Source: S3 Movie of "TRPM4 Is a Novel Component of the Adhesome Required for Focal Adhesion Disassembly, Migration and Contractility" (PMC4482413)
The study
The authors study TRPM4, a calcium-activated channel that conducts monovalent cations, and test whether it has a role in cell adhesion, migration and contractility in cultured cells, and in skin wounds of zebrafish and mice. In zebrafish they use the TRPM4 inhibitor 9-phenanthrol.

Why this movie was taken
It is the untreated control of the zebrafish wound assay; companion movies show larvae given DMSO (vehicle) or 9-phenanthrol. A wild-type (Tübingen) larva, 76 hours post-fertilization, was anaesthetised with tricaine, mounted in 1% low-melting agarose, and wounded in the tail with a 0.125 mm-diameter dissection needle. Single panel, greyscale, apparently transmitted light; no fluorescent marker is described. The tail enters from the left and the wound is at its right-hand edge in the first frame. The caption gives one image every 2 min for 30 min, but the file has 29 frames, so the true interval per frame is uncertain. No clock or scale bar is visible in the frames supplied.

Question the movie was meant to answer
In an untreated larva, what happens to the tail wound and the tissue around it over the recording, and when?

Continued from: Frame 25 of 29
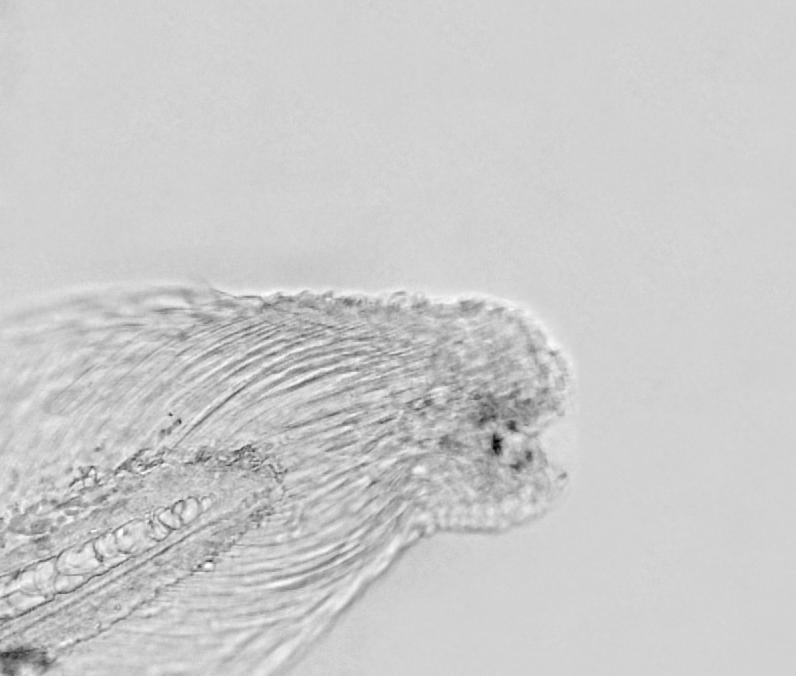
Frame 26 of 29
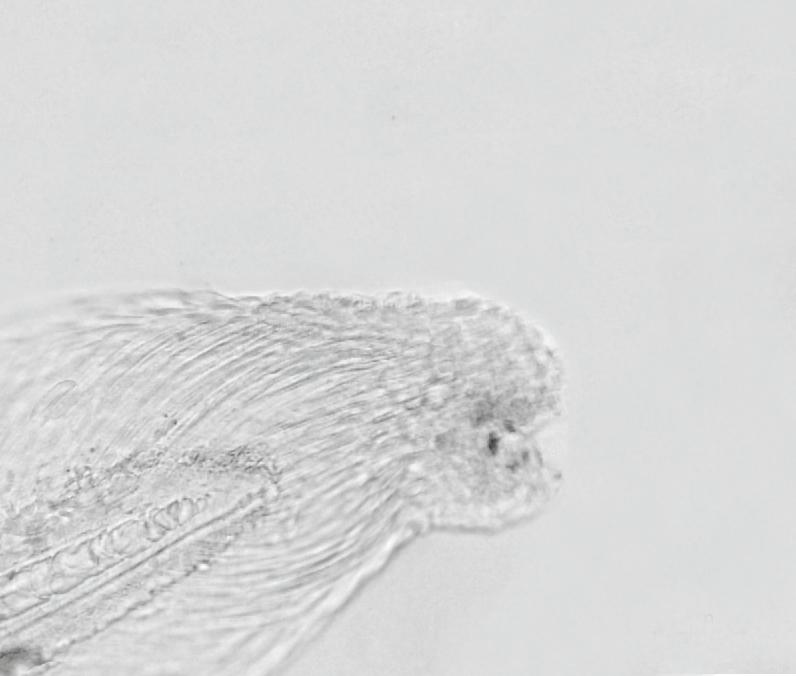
The wound and the strained fold behind it are essentially holding, which fits the slowing seen in the last interval. The axis tip, dark granule and smaller lobe slip toward the body by nearly the same small amount, so this is mostly movement of the whole tail. The granule gains almost nothing on the axis tip, and there is no clear further shallowing of the wound. The larger lobe's outer margin sits only marginally further in on the body side, within what tilt or the focus change could produce.

The actinotrichia stay arched toward the injury and the mouth stays open. Residual tension in the bunched, probably actomyosin-rich epidermis may now be balanced by the stiffness of the compressed matrix, although lasting deformation would look the same. The pale pocket persists, so fusion remains unsupported.

The regular bulges along the smaller lobe's outer margin have faded with refocusing, so they cannot be taken as a cell response.

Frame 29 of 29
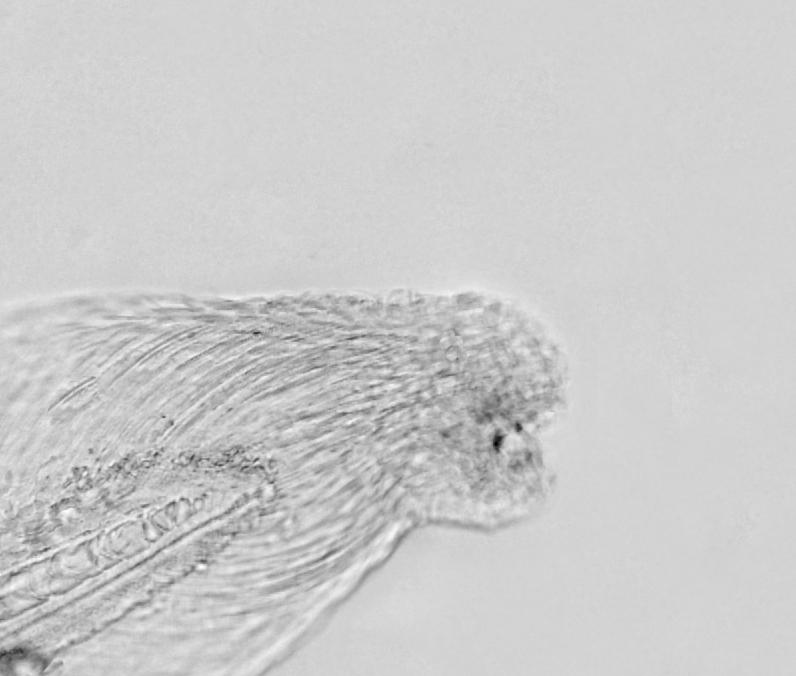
The wound ends the recording contracted to a shallow notch, roughly a tenth of its starting depth. Its base is probably still creeping outward, while the fold around it nearly holds its shape. The two dark granules bordering the pale pocket edge toward the mouth as the axis tip slips slightly toward the body. The one nearer the mouth moves furthest, so my note that shallowing had stalled may have been premature. A taut, probably actomyosin-rich margin or crawling epidermis could cause this.

The larger lobe's outer margin no longer moves inward and the actinotrichia stay arched, so gathering of the matrix has reached a plateau there; the smaller lobe's margin still edges in slightly. The larger lobe's outline near the wound changes briefly with focus, showing that the bunched tissue has depth and that tilt contributed to earlier apparent changes.

Overall, this untreated fin narrows its gap mainly in the first third, pinches off the inner part of the slit just before the midpoint, and compresses the surrounding fold until about three-quarters through. The axis stays intact. The enclosed pocket shows that the edges met around it, but whether the epidermis has sealed cannot be told from these frames.

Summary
The larval fin fold is two epidermal sheets around a collagenous matrix stiffened by actinotrichia, so tension at a cut margin can deform tissue well beyond it. Here the gap was already about a tenth narrower by frame 2 and a little under half its width by frame 5. By frame 9 its inner part was a slit, roughly a sixth of its starting width. Around frames 12 to 14 the smaller lobe's bulging edge met the larger lobe's partway along the slit, leaving a pale pocket behind the contact. Until about frame 22 both lobes' outer margins drew in and actinotrichia arched toward the injury. The larger lobe then stopped, while the smaller lobe kept edging in, ending about half its starting distance from the axis.

Small slips carried the axis bodyward considerably, while the wound base lagged and the lobe tips retreated with the axis. Actomyosin contraction and epidermal crawling are both likely drivers: in other larval fin wounds superficial cells mainly contract and basal cells mainly migrate (PMC7721437). Neither was labelled here.

If the recording lasted 30 min, frames 5, 9, 14 and 22 fall near 4, 9, 14 and 23 min. At 2 min per frame, these times roughly double. Similar fin lacerations contract over about 15–20 min (PMC7721437), which fits the shorter scale better but does not settle it.

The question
The movie answers this partly. The untreated wound contracts quickly, and its gap narrows mainly between frames 1 and 9. The inner slit is pinched off before the midpoint, the surrounding fold is compressed until about frame 22, and by frame 29 only a shallow notch, about a tenth of the starting depth, remains between bunched lobes. The axis shows no evident injury response. The order of events is clear: early narrowing with edge thickening, a slit, pinching-off during wider gathering, then a near plateau.

Epidermal sealing is not shown, because apposed edges and fused sheets look alike here. Absolute timing is uncertain, focus changes and tilt limit measurement, and every fourth frame is darker with stronger contrast. The DMSO larva also bunches its wound closed, whereas the 9-phenanthrol larva still shows a slit in its last frame. With one larva each and differently shaped cuts, this is only suggestive about TRPM4.

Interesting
1. The matrix deforms far from the cut: actinotrichia bend across the larger lobe by frame 22 and stay arched at frame 29. This could be sustained tension or lasting deformation. I am confident of bending, less so of its extent given tilt. Late laser cuts would test for recoil; myosin inhibition and three-dimensional imaging would test cause and tilt.

2. The wound base separates from the axis tip while the lobe tips keep a similar distance from it. A clump on the smaller lobe's cut edge, followed from about frame 10, ends roughly half again as far from the axis tip, so the wound may close from its base outward. Confidence is moderate, because focus changes alter which edge is visible. By eye, the base also moves outward in the 9-phenanthrol larva, so this step alone may not need TRPM4. Photoconverted epidermal patches with labelled membranes and junctions would distinguish zippering, tissue advance and simple apposition.

3. By frame 29 a compact, granular cap meets the fibre-rich fold at a sharp kink in the smaller lobe. The cap could be crowded epidermis, swollen cells or folded matrix. The kink is clear; the cause is a guess. Labelled nuclei and cell-volume imaging, in hypotonic and isotonic medium, would separate crowding from swelling.

